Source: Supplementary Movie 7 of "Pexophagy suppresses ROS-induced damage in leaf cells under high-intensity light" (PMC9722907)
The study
The authors work on Arabidopsis thaliana leaves and ask how plant cells deal with peroxisomes under different light intensities, and what part autophagy plays. They compare wild type with mutants in autophagy (ATG) genes, using fluorescent markers in living leaf cells.

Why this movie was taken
It is one of a set of matching time-lapse recordings of the autophagy protein ATG18a in wild type, atg2 and atg7; this one is the atg7(p4) mutant, after adaptation to normal white light (100 µmol m−2 s−1). Magenta is RFP-PTS1, which marks peroxisomes; green is ATG18a-GFP. White is where the two signals overlap. The grey background appears to be a merged bright-field image. It is a single panel from a confocal microscope, showing what is most likely a leaf mesophyll cell, one frame every 5 s; the printed clock (min:s) runs from 00:00 to 02:25. The scale bar is probably 10 µm, as in the companion movies.

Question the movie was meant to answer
How is ATG18a-GFP distributed relative to peroxisomes in an atg7 cell, and does this change over time?

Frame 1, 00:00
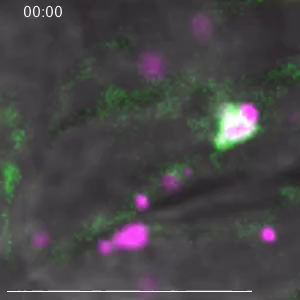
Peroxisomes in this leaf cell carry out photorespiration and break down the hydrogen peroxide it produces, so their proteins become oxidised and worn ones have to be removed. Plants normally do this by pexophagy: a cup-shaped membrane, the phagophore, encloses the peroxisome and delivers it to the vacuole. ATG18a binds the lipid PI3P and, with ATG2, is thought to help supply lipid to the growing cup. ATG7 activates ATG8 and ATG12 for conjugation, so without it ATG8 cannot be attached to the membrane and autophagy is blocked. The movie asks whether ATG18a still reaches peroxisomes under that block, and whether it stays.

At the start, ATG18a is already concentrated on one peroxisome cluster, about 2 µm across if the bar is 10 µm. It overlaps much of the cluster and extends past it on one side, while a rounded peroxisome at the edge carries little. A second large peroxisome body, probably several pressed together, has no comparable ATG18a, nor do the scattered single ones. Recruitment is therefore selective and does not need ATG7, and clustering alone does not seem to trigger it. The remaining ATG18a is faint in the cytoplasm. The strong patch could be a stalled autophagy site, but one frame cannot show whether it persists, and confocal overlap cannot tell a membrane wrapping the peroxisomes from one lying against them.

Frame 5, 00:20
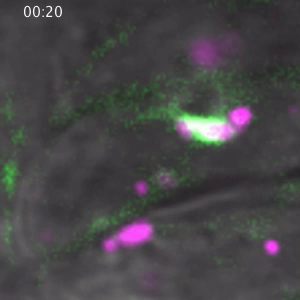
ATG18a stays on the same peroxisome cluster for these 20 s while the cluster is reshaped, so it is held on something that moves and deforms with the group. The compact mass draws out along the faint cytoplasmic ATG18a layer into a body about 3 µm long, and the strong label stretches with its core. This fits ATG18a bound to a flexible, PI3P-bearing membrane, although a protein aggregate among the peroxisomes could look similar.

The rounded peroxisome stays at the edge and gains little ATG18a. Another weakly labelled one emerges beside the core at 00:10 and shifts toward the rounded one by 00:20; it may have turned out from behind the cluster or arrived from another focal plane. Contact with the core therefore does not quickly spread ATG18a to neighbours.

Elsewhere a lone peroxisome travels roughly 2 µm, mostly after 00:10, so transport continues, probably by myosin on actin, which may also pull on the cluster. The second large body barely moves and still lacks ATG18a. Twenty seconds is too short to call the site stalled.

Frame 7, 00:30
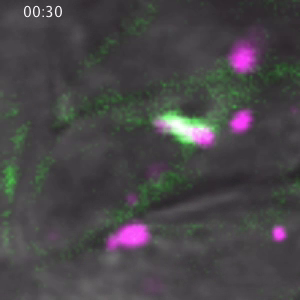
The ATG18a-marked core parts from the rounded peroxisome and keeps its ATG18a, so that peroxisome was a loose neighbour rather than firmly bound in the group. The two are barely apart at 00:25 and clearly separate by 00:30, mainly because the core shifts and tilts away while the rounded peroxisome hardly moves. It is left without detectable ATG18a, which strengthens the view that touching the core does not pass the label on.

Within the core, ATG18a now forms an elongated band between a peroxisome at one end, which it partly overlaps, and a smaller, dimmer one at the other. The band moves with both, so ATG18a probably sits on material that holds them together, either a stalled phagophore membrane or an aggregate. Cytoplasmic flow or actin-based pulling could have moved the core.

A peroxisome beyond the cytoplasmic layer shifts and comes into focus without ATG18a, and the second large body still lacks it, so recruitment remains selective.

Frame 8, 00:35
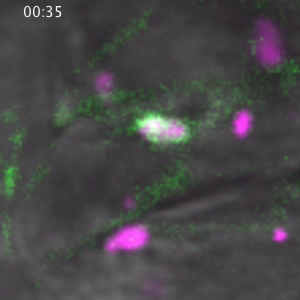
The ATG18a-marked core moves about 1 µm further from the rounded peroxisome in 5 s and becomes shorter, keeping most of its label. ATG18a now also borders the peroxisome at the trailing end, running along its lower side and around its tip, where the label had been weak or absent. ATG18a is therefore not confined to a band between the two peroxisomes, as it seemed at 00:30. The core probably rolled and exposed another face of a coat that was already there; new membrane growth is less likely in 5 s. A partial rim fits a phagophore-like membrane lying against the peroxisome better than a central aggregate, but one frame cannot show that it encloses it.

The peroxisome beyond the cytoplasmic layer moves away and looks dimmer and elongated, probably leaving focus, while another appears beside a cytoplasmic strand. Neither gains clear ATG18a, and the rounded peroxisome and second large body stay nearly still and unlabelled.

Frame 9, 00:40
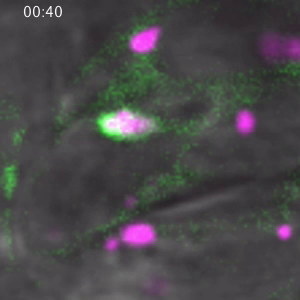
The ATG18a-marked core speeds up away from the rounded peroxisome, covering about 1.6 µm in 5 s (0.3 µm/s) in the same direction after about 1 µm in the previous 5 s, which suggests streaming or sustained actin-based pulling. ATG18a stays with it but is now uneven: strongest as a cap over the leading end and along the lower side, and weak at the tapered trailing end, where a rim showed at 00:35. Rolling or tilting through the focal plane probably explains this better than ATG18a relocating. A one-sided cap fits an open membrane lying against the peroxisomes, though an aggregate pressed to one side remains possible.

The second large body separates into a large oval peroxisome mass and a small round one, supporting the idea that peroxisomes were pressed together there; fission is possible but less likely. Neither part has ATG18a. The dim peroxisome beside the strand is gone and a bright one lies further along, perhaps the same organelle carried into focus. It too lacks an ATG18a patch, so the selectivity holds.

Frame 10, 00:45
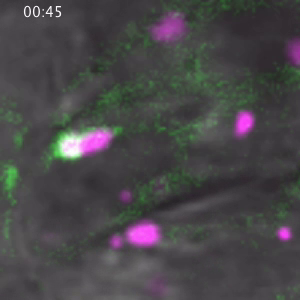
The ATG18a-marked core is carried on, by about 1.9 µm or three-quarters of its own length in 5 s, its fastest step so far, and ATG18a is now plainly unequal between its two peroxisomes. ATG18a covers most of the leading peroxisome and extends past its front, while the trailing one shows bright RFP-PTS1 with only a thin upper edge of ATG18a and a small spot at its tip. The lower rim seen at 00:40 is no longer clear, so the core has probably rolled again; loss of ATG18a from that side is possible. The sharp boundary suggests selection of one peroxisome even within a touching pair, though a membrane or aggregate pressed against its face would overlap similarly.

A peroxisome across the cytoplasmic layer moves the opposite way, dimming and broadening as it probably leaves focus. These opposed movements argue against whole-cell drift and fit separate actin tracks or local streams. The large oval mass and its small neighbour barely shift and still lack ATG18a.

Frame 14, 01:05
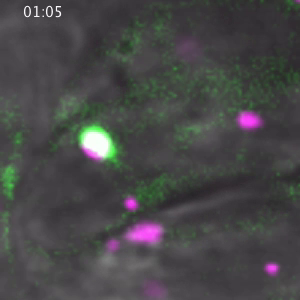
The ATG18a-marked core stops its forward run, staying within about 0.4 µm from 00:50 to 01:00, and by 01:05 has started back the way it came. It also turns through depth, so its ATG18a drops out of view and returns, probably without leaving the peroxisomes. By 00:50 the strong ATG18a has gone together with the leading peroxisome's RFP-PTS1, leaving one dimmer peroxisome with little ATG18a, probably the former trailing partner. That joint loss fits the labelled end tipping out of focus better than ATG18a dissociating. A faint ATG18a speck shows just beyond this peroxisome at 00:55; at 01:00 a patch lies on that side, and by 01:05 ATG18a covers nearly all of a compact body except one edge. It is brighter than before the gap, as a return to focus could explain, but rapid re-recruitment from the faint cytoplasmic pool is not excluded. The two peroxisomes may now lie one above the other, so this broad overlap does not show engulfment.

Nearby, a small peroxisome comes into focus by the cytoplasmic strand, another travels away along its own path, and the large oval mass deforms. None gains an ATG18a patch, so selectivity holds, although the core's identity across the gap is inferred.

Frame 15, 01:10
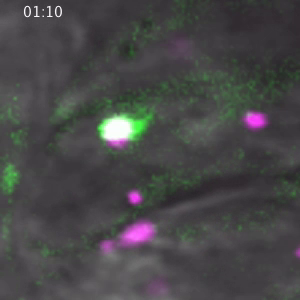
The ATG18a-marked core is now clearly travelling back along the route it came, toward the rounded peroxisome it left at 00:30, by about 1.2 µm or somewhat over half its length in 5 s, and it turns as it goes. The reversal fits a switch of actin track or local stream. Its long axis, its ATG18a-poor edge and the side where ATG18a projects all swing the same way, the bare edge by less than the projection, so the coat behaves as if fixed to one face of the peroxisomes rather than exchanging freely around them. The bare edge persists through the turn, which argues against complete enclosure at this focal plane.

ATG18a also extends past the peroxisome as a tapered tail without RFP-PTS1, pointing roughly along the direction of travel; at 01:05 only a short, faint projection showed there. The tail could be phagophore-like or ER-linked membrane drawn out by actin-based pulling, or aggregate material brought into focus by the turn. Outgrowth in 5 s is less likely.

The large oval mass tilts and shifts slightly with its small neighbour, while a small peroxisome travels toward the edge of view. None gains an ATG18a patch.

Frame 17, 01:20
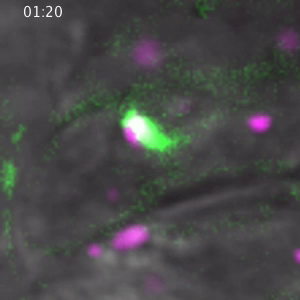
The ATG18a-marked core slows while it keeps turning, bringing into view how much ATG18a lies beside the peroxisome rather than over it. The ATG18a tail and the bare peroxisome edge swing the same way through 01:15 and 01:20, supporting one attached body that rotates as a unit. By 01:20 the tail has become a broad lobe about as long as the peroxisome, with a small ATG18a projection at the opposite end. Because it persists for 10 s, the tail is unlikely to be a passing streak. It probably looks larger because the turn shows it side-on, though stretching could contribute. So bulky a lobe fits a thin, tight coat less well; a stalled, piled-up membrane or an ATG18a-rich aggregate both remain possible. The exposed edge still argues against complete enclosure.

The small round peroxisome moves clear of the large oval mass, so they were not firmly joined. The peroxisome by the strand dims, probably leaving focus. Neither these nor the blurred peroxisomes across the cytoplasmic layer gain an ATG18a patch.

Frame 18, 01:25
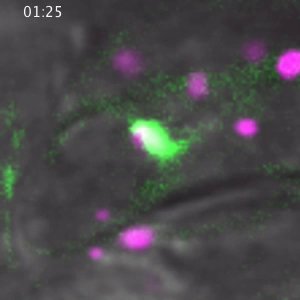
The ATG18a-marked core now creeps along, lobe first, by about a fifth of its length, and its peroxisome is harder to see while ATG18a stays strong. RFP-PTS1 dims in both the overlap and the bare edge, which also narrows, and its dim signal reaches part of the way under the lobe. The core has probably rolled so that the peroxisome tips out of focus and the ATG18a body stays in it, meaning the two occupy partly different depths. Engulfment or breakdown of the peroxisome within 5 s is unlikely, especially without ATG7. The lobe ends in a short ATG18a finger toward the cytoplasmic strand, which could be a membrane link or simply adjoining cytoplasm.

Other peroxisomes keep moving: a large bright one enters at the edge of view, and another appears within the ATG18a-containing cytoplasmic layer, by transport or by rising into focus. The latter overlaps only ATG18a about as faint as its surroundings, so lying in the cytoplasmic pool does not by itself build a patch. The rounded peroxisome that the core left at 00:30, which has stayed in that area, moves about 0.5 to 1 µm toward the returning core, still unlabelled.

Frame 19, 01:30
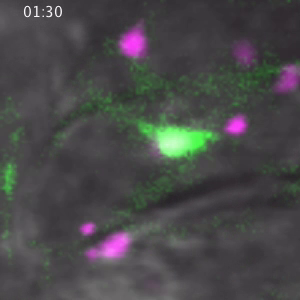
The ATG18a-marked core speeds up again, moving lobe first by about 0.9 µm, a third of its length, in 5 s and swinging round until its lobe points at the rounded peroxisome it parted from at 00:30. RFP-PTS1 still lies under much of the ATG18a, and a faint bare edge trails behind. The peroxisome therefore remains attached, probably tilted partly out of focus.

ATG18a now tapers at both ends: the leading finger persists, and a weaker arm trails back into the faint ATG18a layer, where only a small point showed at 01:25. A tether to ER or other membrane, or cytoplasm drawn out along a strand as the core moves, could give this shape. It suits a deformable attachment better than a free, rigid aggregate, but does not exclude aggregate material in the lobe.

The gap to the rounded peroxisome closes from about 2 µm to 0.4 µm, mainly because the core approaches, and that peroxisome stays unlabelled even at this second close meeting. The large oval mass shifts against a small peroxisome, also without ATG18a, so neither proximity nor contact triggers recruitment. The peroxisome in the cytoplasmic layer is gone, moved or out of focus.

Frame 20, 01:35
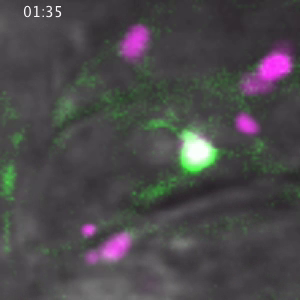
The ATG18a-marked core travels about another 0.9 µm and turns end-on, bringing its peroxisome back into focus. RFP-PTS1 is strong again at its centre, confirming that the dimming at 01:25 was not loss of the peroxisome. The elongated lobe has disappeared as a separate projection, and ATG18a now borders the peroxisome below and along its sides, with a thin bare edge on the upper side. The lobe probably swung above or below the peroxisome; its wrapping around within 5 s is less likely. The incomplete rim could be a cup-like membrane seen end-on or a broader aggregate overlying it.

The trailing arm is now a thin, curved ATG18a strand reaching a small knob on the core and skirting a round, unlabelled body. A membrane tether is possible, but so is cytoplasm squeezed around that body.

The core passes beside the rounded peroxisome without joining it, and is now about as far from it as when they parted at 00:30. That peroxisome shifts about 0.4 µm away, and two others come to lie against each other or overlap in projection; none gains an ATG18a patch.

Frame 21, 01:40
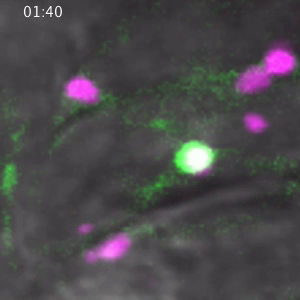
The ATG18a-marked core nearly stops travelling but keeps turning, and its thickest ATG18a now lies on the side away from the rounded peroxisome. The bare peroxisome edge has gone from the upper side to the lower one, where only a sliver shows, while RFP-PTS1 stays bright under the overlap. A one-sided coat carried round by a rolling or tilting core probably explains this better than ATG18a redistributing in 5 s. An incomplete cover thus persists, though an aggregate pressed to one face still fits.

The knob has gone and the curved strand has thinned to a barely detectable line between the core and a faint patch of ATG18a. The link is therefore weaker or partly out of focus, and one frame cannot tell a membrane tether from displaced cytoplasm.

Meanwhile a large peroxisome apparently travels about 3 µm, twice its own length, to the edge of the faint ATG18a layer, consistent with fast actin-myosin transport or streaming. It gains no patch, nor do the still-touching pair, so the block in atg7 leaves peroxisome movement and selective ATG18a labelling intact.

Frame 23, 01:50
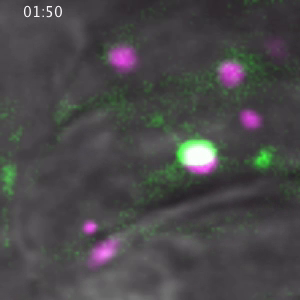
The ATG18a-marked core stays almost in place while its bare peroxisome edge widens from a sliver to a clear crescent, sharply bounded against an ATG18a cap on the opposite side. Further tilting probably exposes this edge. It strengthens the picture of a one-sided attachment, either an open, stalled membrane or an aggregate pressed to one face, rather than complete enclosure. A brighter ATG18a arm joins the core at 01:45, then fades into diffuse cytoplasmic signal by 01:50; it may be a passing cytoplasmic strand or a membrane link leaving focus.

A separate ATG18a spot without detectable RFP-PTS1 appears between 01:45 and 01:50. ATG18a can therefore concentrate away from visible peroxisomes, perhaps on another autophagy site or PI3P-rich endosome. Arrival by transport or from another depth is likelier than assembly within 5 s, and no shedding from the core is visible.

The touching peroxisomes part by 01:45, so they were not firmly joined. Other peroxisomes shift or change focus, still without strong ATG18a patches.

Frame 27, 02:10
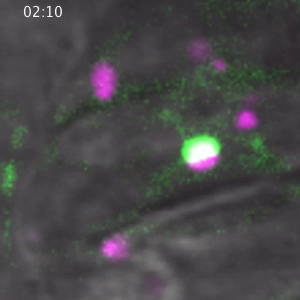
The ATG18a-marked core is now almost stationary and only rocks slightly. For the full 20 s, ATG18a keeps the same one-sided cap and RFP-PTS1 the same sharply bounded bare crescent, about a quarter of the peroxisome's visible area. With the rolling nearly stopped, the cap neither spreads over the peroxisome nor leaves it, which is the best evidence so far for a stable, non-progressing attachment. A stalled open phagophore fits, as does an aggregate fixed to one face. The faint ATG18a patch seen near the core since 01:40 also stays, joined to it off and on by a thin strand, so a membrane or cytoplasmic link may be lasting after all.

The separate ATG18a spot does not stay put: it lies about 1 µm farther from the core at 01:55, an elongated patch is close to the core at 02:00, and only a faint streak remains by 02:10. These need not be one structure, so a passing cytoplasmic strand or a moving endosome is likelier than a fixed autophagy site.

The large oval peroxisome mass extends a narrow tail by 02:00, shows a small bright body at its end at 02:05, then looks compact. Probably two peroxisomes slid over each other, though a retracting peroxisomal extension is possible. Like the nearby rounded peroxisome, it gains no ATG18a patch.

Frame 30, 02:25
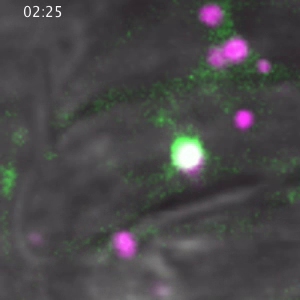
The ATG18a-marked core drifts slowly again after 02:15, by about 0.6 µm, and its bare RFP-PTS1 crescent shrinks from over a quarter of the peroxisome's visible area to a faint edge within 10 s. The crescent stays on the same side while it narrows and the peroxisome keeps its size, so ATG18a now overlaps more of it. Tilting in depth is probably the cause, because the crescent opened just as quickly between 01:40 and 01:50, but spreading of the cap cannot be excluded. This qualifies my 02:10 reading: the apparent coverage depends on orientation.

The large oval mass stays where it was and becomes more compact. An elongated peroxisome near the far end of the cytoplasmic layer is gone by 02:15, while a similar one appears about 5.6 µm away within the ATG18a-containing cytoplasm and resolves into two peroxisomes by 02:20. Streaming at about 1.1 µm/s could have carried it, but so could a new arrival. More peroxisomes gather there by 02:25, none with a strong ATG18a patch. A compact ATG18a spot returns at 02:15 almost where the 01:50 one lay and is gone 5 s later; ATG18a also marks endosomes [PMC10050702], so a passing endosome is possible.

Over the recording, ATG18a apparently persists on one peroxisome group without visible clearance. That fits stalled pexophagy in atg7, although 145 s is short, and membrane and aggregate remain unresolved.

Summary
Leaf peroxisomes that become damaged are normally enclosed by a phagophore and delivered to the vacuole. ATG18a binds PI3P early in that process; atg7 cells cannot attach ATG8 to membranes, so enclosure should not be completed normally.

From 00:00 ATG18a is concentrated on one peroxisome group. By 00:30 the group leaves behind a rounded peroxisome without detectable ATG18a, then travels about 5 µm with its label until 00:45, speeding up to about 0.4 µm/s. The label drops from view at about 00:50 and returns by 01:05, probably through turning in depth, so the group's identity across that gap is inferred. The group then reverses, and by 01:30 is back within 0.4 µm of the same rounded peroxisome, which still gains no ATG18a. At 01:20 ATG18a forms a lobe beside the peroxisome, and at 01:35 an incomplete rim. From 01:50 to 02:10 a one-sided cap holds steady while the core is nearly still; at 02:25 a small bare edge remains. Other peroxisomes move, touch and separate without gaining strong ATG18a. The site is probably a stalled phagophore, although an aggregate remains possible.

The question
In this atg7 cell, ATG18a is strongly concentrated on one peroxisome group, overlapping and partly bordering it, and is faint in the cytoplasm. Other visible peroxisomes lack comparable label (00:00, 00:40, 02:25). The association apparently lasts all 145 s, while its outline changes with movement and rolling (00:40, 01:20, 01:35). Brief ATG18a spots elsewhere come and go.

The movie answers clearly where ATG18a is and partly whether that changes: the 00:50 gap, the single focal plane and the shrinking bare edge after 02:15 leave slow spreading or exchange open. It shows that accumulation does not require ATG7, but alone it cannot establish stalling. In the companion recordings, one wild-type cell comes to show a thin ATG18a rim around a round peroxisome body by about 01:50, and one atg2 cell shows ATG18a patches beside a peroxisome cluster. The bulky one-sided body here resembles neither exactly, but one cell of each cannot establish a difference.

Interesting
1. ATG18a appears fixed to one side of the peroxisome, with a bulky lobe at 01:20. This could be an open phagophore, ER-linked membrane or aggregate. One-sidedness is fairly certain, its nature is not. In atg2 leaves, earlier work saw a phagophore-like structure near aggregated peroxisomes [PMC3986517]. Correlative electron microscopy would show the structure here; FRAP would test exchange.

2. Contact does not pass ATG18a on: the rounded peroxisome touching the group at 00:00 is without detectable label after separation, and again after the group returns to it at 01:30. Selection may depend on each organelle's own damage. The selectivity is clear here, the cause is a guess. Combine ATG18a with a peroxisomal redox sensor, and see whether damaging single peroxisomes by light recruits it.

3. The labelled group remains mobile, travelling one way from 00:30 to 00:45 and back again from 01:05 to 01:35, lobe first at the end. Persistent ATG18a therefore does not anchor peroxisomes, and the attached material may even be pulled. Mobility is certain, pulling speculative. Imaging actin and ER in three dimensions, with latrunculin or myosin mutants, would separate pulling from streaming.

